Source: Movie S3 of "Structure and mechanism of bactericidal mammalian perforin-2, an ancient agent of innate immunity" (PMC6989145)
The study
The authors examine how mouse perforin-2 (PFN2), an immune protein of macrophages and other phagocytes, assembles and acts on membranes, using cryo-EM, crystallography, high-speed atomic force microscopy (HS-AFM) and functional assays.

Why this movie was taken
It belongs to the HS-AFM work on PFN2 oligomers before pore formation (pre-pores). No cells are filmed. Purified recombinant PFN2 ectodomain was incubated for 5 min on a supported bilayer of E. coli lipids on mica, rinsed and imaged in buffer at pH 7.5. This is a force-sweep experiment: the average force applied by the scanning tip is changed from about 30 to about 200 pN and back to about 30 pN during the recording. Single panel, no fluorescent marker; the false colour shows AFM topography (brighter is presumably higher; no colour scale is given). The printed clock runs from 1 to 214 s over 214 frames, about 1 s per frame. There is no scale bar, and the frames do not mark when the force changes.

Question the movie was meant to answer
How do PFN2 oligomers on the lipid bilayer respond when the tip force is changed, and what does this say about how they are associated with the surface?

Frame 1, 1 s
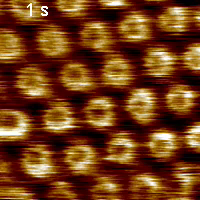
Perforin-2 (PFN2) ectodomains have assembled into ring-shaped oligomers on a bilayer of E. coli lipids, and the AFM tip is tracing their upper surface. In phagocytes PFN2 is thought to attack engulfed microbes. Structural work shows that its subunits, typically about 16, first form a pre-pore ring, with the membrane-targeting P2 domains facing the bilayer and the pore-forming MACPF domains pointing the opposite way. Acidification, as in a maturing phagosome, then triggers the large rearrangement that inserts a β-barrel. At pH 7.5 that trigger is absent, so these rings are probably pre-pores resting on the lipid, although topography alone cannot prove it.

The oligomers crowd the membrane in a loose, nearly hexagonal array, each separated from its neighbours by lower ground. Many show a raised rim around a central depression, as expected of rings, while others look filled or incomplete; line-by-line streaks make individual subunits and true gaps unreadable. One oligomer cut by the edge looks wider and taller than the rest, perhaps a differently assembled ring.

The recording should start near 30 pN, and at this load the rings stay in place well enough to be resolved. Raising the force will test whether they are firmly anchored, or only loosely held and able to be displaced or deformed, and whether lowering it restores them.

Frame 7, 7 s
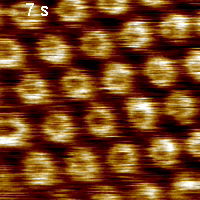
The PFN2 oligomers hold their arrangement: every ring keeps the same neighbours at nearly the same spacing, and none visibly leaves, joins or breaks apart over six seconds of repeated scanning. The whole array shifts together by about a fifth of a ring spacing, most simply explained by drift between tip and sample, though sliding of the entire sheet cannot be excluded. Single rings free to diffuse in a fluid bilayer would be expected to wander relative to one another or smear; pre-pores of the human protein do look mobile and poorly resolved on E. coli lipids until dense hexagonal packing slows them (PMC6753088). Crowding, contacts between rings and P2 binding to lipid probably restrain them together here, and this interval cannot separate those causes.

The tall parts of each rim change from frame to frame, and rings that looked filled or incomplete at 1 s show a central depression in other scans. Those differences were therefore mostly scanning noise, not reliable signs of missing subunits. The wider oligomer stays wide, which supports a real difference in assembly. No response to increased force is evident yet.

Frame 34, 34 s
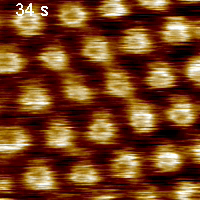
The PFN2 oligomers stay in place but begin to present a different surface to the tip. From about 21 s onward, many look more compact, with a fuller, less distinct central depression, and patches of intermediate height flank some rings or bridge them to a neighbour. The bridges recur between several of the same neighbours in later scans, so they are probably more than line noise, although the narrowing is modest and uneven.

One reading is that the load has started to rise, and the tip presses down or tilts flexible upper parts of the rings, or nudges loosely held rings during each pass. The low bridges could then be displaced protein edges or rings caught in motion. A change in tip shape could produce similar outlines, and the force step is not marked, so the cause remains open.

No ring is lost, and neighbours are retained apart from slight shared drift. Nothing here indicates pore insertion; whether the outlines recover when force falls will be informative.

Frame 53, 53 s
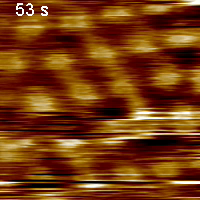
The PFN2 array abruptly stops presenting well-formed rings to the tip between 50 and 53 s. Up to 51 s each oligomer keeps its neighbours, although the central depressions become harder to resolve. The first sharp streaks cut across the lower rows at 52 s. At 53 s the upper rows survive as blurred mounds at nearly their former sites, while a streaked band farther down replaces several oligomers and only a few faint mounds remain beyond it.

The likeliest cause is an increase in load: the tip flattens or tilts the oligomers and drags some sideways as it passes, as expected if they are held weakly to the lipid. Poor tip tracking or a changed tip could also lower contrast and create streaks, so missing outlines do not prove detachment. The height scale seems to be reset from scan to scan, so the fainter mounds need not be shorter. Nothing here suggests pore insertion, which in other HS-AFM work makes PFN2 rings on E. coli lipid about 4 nm taller (PMC9418332).

The intermediate-height bridges stayed between the same neighbours, even at 53 s, so they are probably persistent low material, perhaps protein, rather than rings caught in motion as I suggested earlier.

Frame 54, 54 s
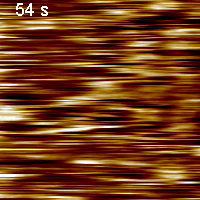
The PFN2 oligomers no longer hold still long enough for the tip to outline them, and the disruption now reaches almost the whole array. Mounds that spanned many successive scan lines at 53 s are broken into streaks one or a few lines thick, as expected if the rings are pushed sideways or shift between passes. Higher load is the likely cause, with weak attachment to lipid letting the oligomers slip, although unstable tip tracking can also produce alternating high and low streaks.

The loss is uneven: several blurred mounds persist on one side near former sites, so some protein probably remains in place. A tall patch at the opposite edge could be displaced protein or a tracking error.

The collapse came in patches over about two scans: streaks cut the lower rows at 52 s, and at 53 s mounds were still traced on both sides of a streaked band. That would fit oligomers slipping now and then as the load neared what they can withstand, rather than one instantaneous step, and gives no sign that the upper rows were better anchored. Whether the rings have detached or only been mobilised cannot yet be told.

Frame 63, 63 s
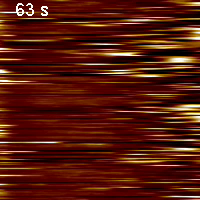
The tip now appears to be sweeping PFN2 oligomers out of much of the scanned area, so the earlier loss of outlines was more than blurring. By 55 s much of one side is low and nearly smooth, as expected of bilayer without stable rings. By 57 s this region has a fairly distinct border about halfway across, and by 63 s it extends well beyond the middle. Clearing is fast at first, then slower and uneven.

Broken streaks concentrate toward the opposite side, with shorter ones along the near edge, so mobile protein probably collects at the margins or re-enters from outside. Compact mounds appear there briefly, at 61 and 63 s, but no array re-forms.

Many scan lines are quiet over the cleared membrane yet jagged beyond it, which weakens my tracking-error explanation. Sideways displacement under high load fits weakly held pre-pores better than inserted pores, though oligomers flattened or moving too fast to trace could also look absent. Whether they detached or slid along the lipid remains open.

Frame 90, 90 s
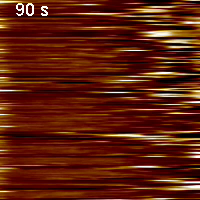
The cleared bilayer reaches its widest extent and then begins to shrink, as mobile PFN2 presses back from the margins. Clearing continues slowly to about 77 s, and quiet, low membrane covers most of the scan width, with fluctuations, until about 87 s. After that the broken streaks on the far side reach further inward, and by 90 s the clear zone is at or below the low end of its range over the preceding 15 s. This may be the start of refilling, perhaps because the load is easing.

Isolated streaks one or two lines thick still cross the cleared membrane and are gone in later scans, as expected if single oligomers or fragments wander in and are knocked away. Short streaks persist along the near edge too, so protein probably lies just beyond both sides. No ring regains an outline, which suggests the load is still high enough to keep oligomers moving.

The swept surface shows no lasting pits, so the lipid probably survives the force that displaces the protein, although small defects could go unresolved.

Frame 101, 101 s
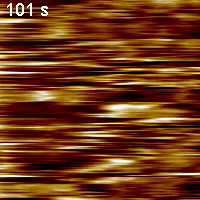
PFN2 is returning to the swept bilayer, probably because the load is being lowered and the tip no longer drives protein out faster than it can re-enter. The clear zone keeps narrowing at 91 to 93 s, so the inward reach at 90 s was the beginning of the return. Streaks then spread quickly inward from the protein-rich far side, with more along the near edge, and by 95 to 96 s they cross nearly the whole area. From 98 to 100 s they thin again over part of the area that had been swept, so the tip probably still pushes some protein back out.

Most of the refilling takes about four seconds, which suggests that much of the displaced protein stayed on the membrane nearby and could slide back. Unbound protein was rinsed away, making fresh binding from solution less likely, though detached oligomers could rebind. Lower force could also reveal protein that was previously flattened or too mobile to trace.

By 101 s some raised patches persist over several adjacent scan lines, so some oligomers or clusters probably move more slowly or are disturbed less. No ring outline or ordered array has returned, so recovery of intact pre-pores is not yet shown.

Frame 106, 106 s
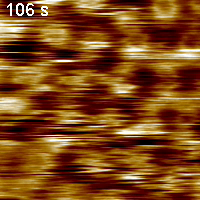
PFN2 oligomers are slowing enough for the tip to trace them again, and at least one is recognisably a ring. At 102 s most protein still appears as streaks, though broader patches span many scan lines in the lowest part of the scan. Similar patches appear at 103 s, and at 104 s, while most of the field is streaked, one mound near the upper edge already has a raised rim around a central depression. It stays at about the same site through 106 s. By 105 to 106 s blurred mounds of roughly ring size occupy much of the bilayer.

Falling load probably explains this: the tip pushes less, so crowded oligomers restrain one another again. A ring outline so soon after refilling suggests that some oligomers stayed intact while displaced, since reassembly from dispersed subunits seems less likely, though this ring cannot be traced to one seen earlier. Recovery is partial. Many mounds change shape or place between scans, streaks still cut across them, and the near-hexagonal order has not returned.

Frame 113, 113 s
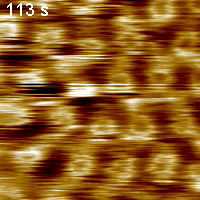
PFN2 oligomers have settled back into a crowded array of recognisable rings, the clearest sign so far that displacement by the tip is largely reversible. Most of the change comes within about one scan: at 107 s several ring-sized mounds with central depressions replace the streaks, and by 109 s they stand in staggered rows over most of the bilayer. Most rings in the lower rows then stay near the same sites through 113 s, apart from small shifts, so crowding again restrains them. One of them has a markedly tall side from 107 to 111 s, then looks lower and even at 112 and 113 s, so some may still be tilting or settling in place.

So abrupt a return suggests that load has dropped and mobile oligomers have stopped being pushed. It strengthens the view that many rings stayed intact, since rebuilding so many from subunits in seconds seems unlikely. Weakly held pre-pores would behave this way; inserted pores should slide less easily.

Recovery remains uneven. Between the settled rows, streaks and a tall patch at 113 s mark oligomers that are probably still moving, or poor tip tracking there.

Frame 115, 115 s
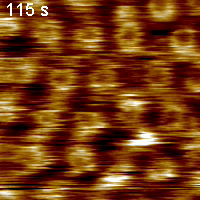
PFN2 oligomers are still jostling into place, so the array is packed but not yet locked. Little changes at 114 s: the lower rings keep their neighbours, and the tall patch with a deep trough beside it persists. Within the next scan that patch disappears, and recognisable, if blurred, rings in roughly regular rows occupy the upper half, with lower ground between them. Loosely held oligomers there have probably slipped into gaps where neighbours restrain them, as expected of mobile, largely intact pre-pores under reduced load.

The lower half becomes less orderly at the same time. One ring stays near its former site, but several others blur or lose their outlines, and tall patches stand among them. They lie close to the sites that were tall from 107 to 111 s and level at 112 to 114 s, so the same oligomers may be switching back to a raised or tilted position instead of new protein arriving, though brief poor tip tracking could mimic this. The lower rows I called settled at 113 s were therefore only temporarily stable.

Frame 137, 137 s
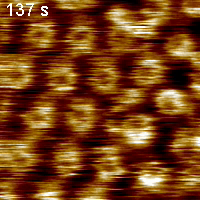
The PFN2 oligomers are back in a nearly hexagonal array that now holds. By 119 s separate rings with central depressions stand in staggered rows across most of the bilayer, and through 137 s most keep the same neighbours, shifting slightly together. The disorder in the lower half at 115 s was therefore brief. Under reduced load, probably near the starting value, crowding and lipid contact again seem enough to hold the pre-pores. Their intact outlines strengthen the case for sliding without breakage, although return to original positions cannot be shown.

The tall patch seen in the lower half at 115 s lies where a ring with one high side stands by 119 s and persists. Well-ordered rings in the same scans lack this asymmetry, so that ring is probably tilted or wedged against neighbours.

Packing defects remain, and they can move. A deep gap stands beside one ring near the edge at 121 to 125 s; at 126 s it is partly filled while the space on the other side of that ring becomes deep and stays so. The bordering rings barely shift, so small or fast-moving protein probably changed places between the spaces. At 137 s tall material joins two upper sites and one ring there blurs, so local shifting may continue.

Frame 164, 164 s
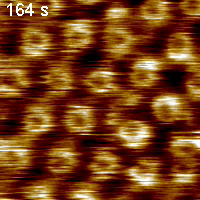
The PFN2 oligomers remain caged by their neighbours, but the array is not frozen. From 137 to 164 s nearly every ring keeps its neighbours and a central depression in most scans, with only small shared shifts. The joined upper sites at 137 s are a distinct ring and a separate tall mound again by 138 s, and the ring below regains its outline within a few scans, so that disturbance was brief. At 153 s a tall band similarly joins two sites beside the lopsided ring, and is gone at 154 s.

The loosest packing is around one deep gap. At 151 s it is partly filled while the space across a neighbouring ring becomes deep, restoring the arrangement seen before 126 s; by 152 s this has reversed. Small or fast-moving protein, too mobile to outline, probably hopped between the two spaces and back within a scan or two, although a tracking fluctuation is possible. Rings bordering the gap repeatedly show the same raised side, which supports tilting where neighbours give uneven support. The lopsided ring near mid-array looks more even at 164 s, perhaps starting to level, though one scan cannot settle it.

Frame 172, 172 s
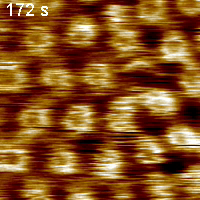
The PFN2 array is rearranging around its packing defects while the well-packed part holds. Rings in the better-ordered half keep their neighbours throughout. In the looser half, oligomers shift in two quick bursts. Between 165 and 167 s the deep gap closes, and rings settle into more even rows that last, with some streaking, until 170 s. At 171 and 172 s that order breaks: a site that held a ring becomes low and streaked, tall material bridges neighbouring sites, and by 172 s a deep gap has opened several sites away.

This looks like mobile pre-pores slipping into vacancies, so that open space is passed through the sheet. Scanning is too slow to follow individual rings through each jump. The tip may supply the push, but a general rise in load should also disturb the ordered half.

The levelling I suggested at 164 s was brief, since the lopsided ring is uneven again at 165 s; its site changes shape with the surrounding packing, which fits tilting or wedging.

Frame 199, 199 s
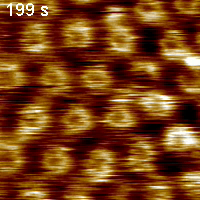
The loose half of the PFN2 array flickers between two packings before one of them prevails. At 173 and 174 s it reverts to an arrangement like that of 167 to 170 s, with an even ring where a deep gap had opened and a compact tall mound nearby. By 175 s the tall rings and gaps of 172 s are back. At 177 s there is another partial switch: an oligomer that had been tall is replaced by streaks, a lower, rounder ring appears part-way toward the next tall ring, and the adjoining gap is lost. The tall packing returns by 178 s and then holds to 199 s, except for a one-scan excursion at 194 s.

So few alternatives, visited repeatedly, suggest that crowding gives these pre-pores two nearly equal ways to pack, and that they slip together between them within about a scan. Their identity cannot be followed between scans, and the tip may supply the push. The change in relative height with site supports tilting or wedging over a fixed difference in subunit number.

Three deep gaps recur in the tall packing, probably bare bilayer the tip can reach. The site that lost its ring stays low, with only streaks or a small mound, so it probably holds mobile or incomplete protein. Rings in the well-packed half keep their neighbours throughout, which suggests a steady, low load. A very tall patch at the edge has been present since 197 s.

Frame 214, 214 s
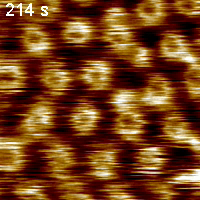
The PFN2 sheet makes one more quick local rearrangement and then holds to the end of the recording. Between 201 and 202 s, within about one scan, two tall rings in the loose half shift and become lower relative to their neighbours, the deep gap between them closes, and a compact tall mound, smaller than a ring, stands beside a neighbouring ring. This closely resembles the packing seen at 167 to 170 s and again at 173 to 174 s, now kept for 13 s. The two packings therefore seem close in stability, and mobile pre-pores slip together from one to the other.

The site that lost its ring stays low, with a small mound next to it; the mounds may be partial oligomers. The lowering of the same two rings with each switch again favours wedging or tilting. The three deep gaps belonged to one packing and were not all stable, while the tall edge patch outlasts many scans.

Rings in the well-packed half keep their neighbours throughout. Clearance, refilling and re-formed rings together indicate sturdy oligomers held only weakly to lipid, as expected of pre-pores, though topography alone cannot exclude every other form of attachment.

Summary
Perforin-2 (PFN2) subunits form ring-shaped oligomers, which rest on an E. coli lipid bilayer. At pH 7.5, without the acid trigger known to favour insertion, these are probably pre-pores. At 1 s they stand in a loose, nearly hexagonal array, restrained by neighbours and lipid contact. Outlines grow more compact from about 21 s, then ring shapes collapse into streaks between 52 and 54 s, probably because the tip load rises. By 63 s the tip has swept protein from over half the area, and clearance is widest from about 77 to 87 s. Protein then creeps back from the margins, and streaks refill the area by 95 to 96 s, probably as load falls. A ring is recognisable at 104 s, many at 107 to 109 s, and an array by 119 s. To 214 s, well-packed rings keep their neighbours while looser ones shift in bursts, returning repeatedly to similar packings. The lipid shows no lasting pits while cleared.

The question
The movie answers the question partly. Ring oligomers at 1 s lose their outlines by 54 s, clear from much of the bilayer by 63 to 77 s, and return as rings at 104 to 119 s, remaining to 214 s. This reversible displacement indicates sturdy oligomers held weakly enough to be pushed across the surface, as expected of pre-pores rather than inserted pores. The frames do not mark the force, so linking each change to it is inference from the known sweep. Individual rings cannot be followed through clearance, so sliding cannot be separated from detachment and rebinding, and returning rings may not be the originals. Topography alone does not identify the attachment.

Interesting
1. Most of the refilling takes about four seconds (92 to 96 s), and rings follow by 107 to 109 s. Pre-pores might therefore slide across membranes before inserting. I am fairly confident of mobility near the tip. In other AFM work, sparse human pre-pores on E. coli lipids also looked mobile, and dense packing slowed them (PMC6753088), but a tip was present there too. Single-particle tracking of labelled PFN2 without a tip, on fluid and gel-phase lipids, would test this.

2. The loose half switches within about a scan between a few packings (165 to 167 s, 172 to 178 s, briefly at 194 s, 201 to 202 s), while well-packed rings hold. Crowding may give caged pre-pores two nearly equal arrangements. I am fairly confident of the switching, but the tip may drive it. Varying protein density, force and scan speed would separate these causes.

3. Some rings have one high side and become lower relative to neighbours when they move, so packing may tilt or wedge them. This is tentative, since subunit number or tip tracking could contribute. Faster imaging, scanning in several directions and cryo-electron tomography of bound rings could distinguish tilt from differences in assembly.

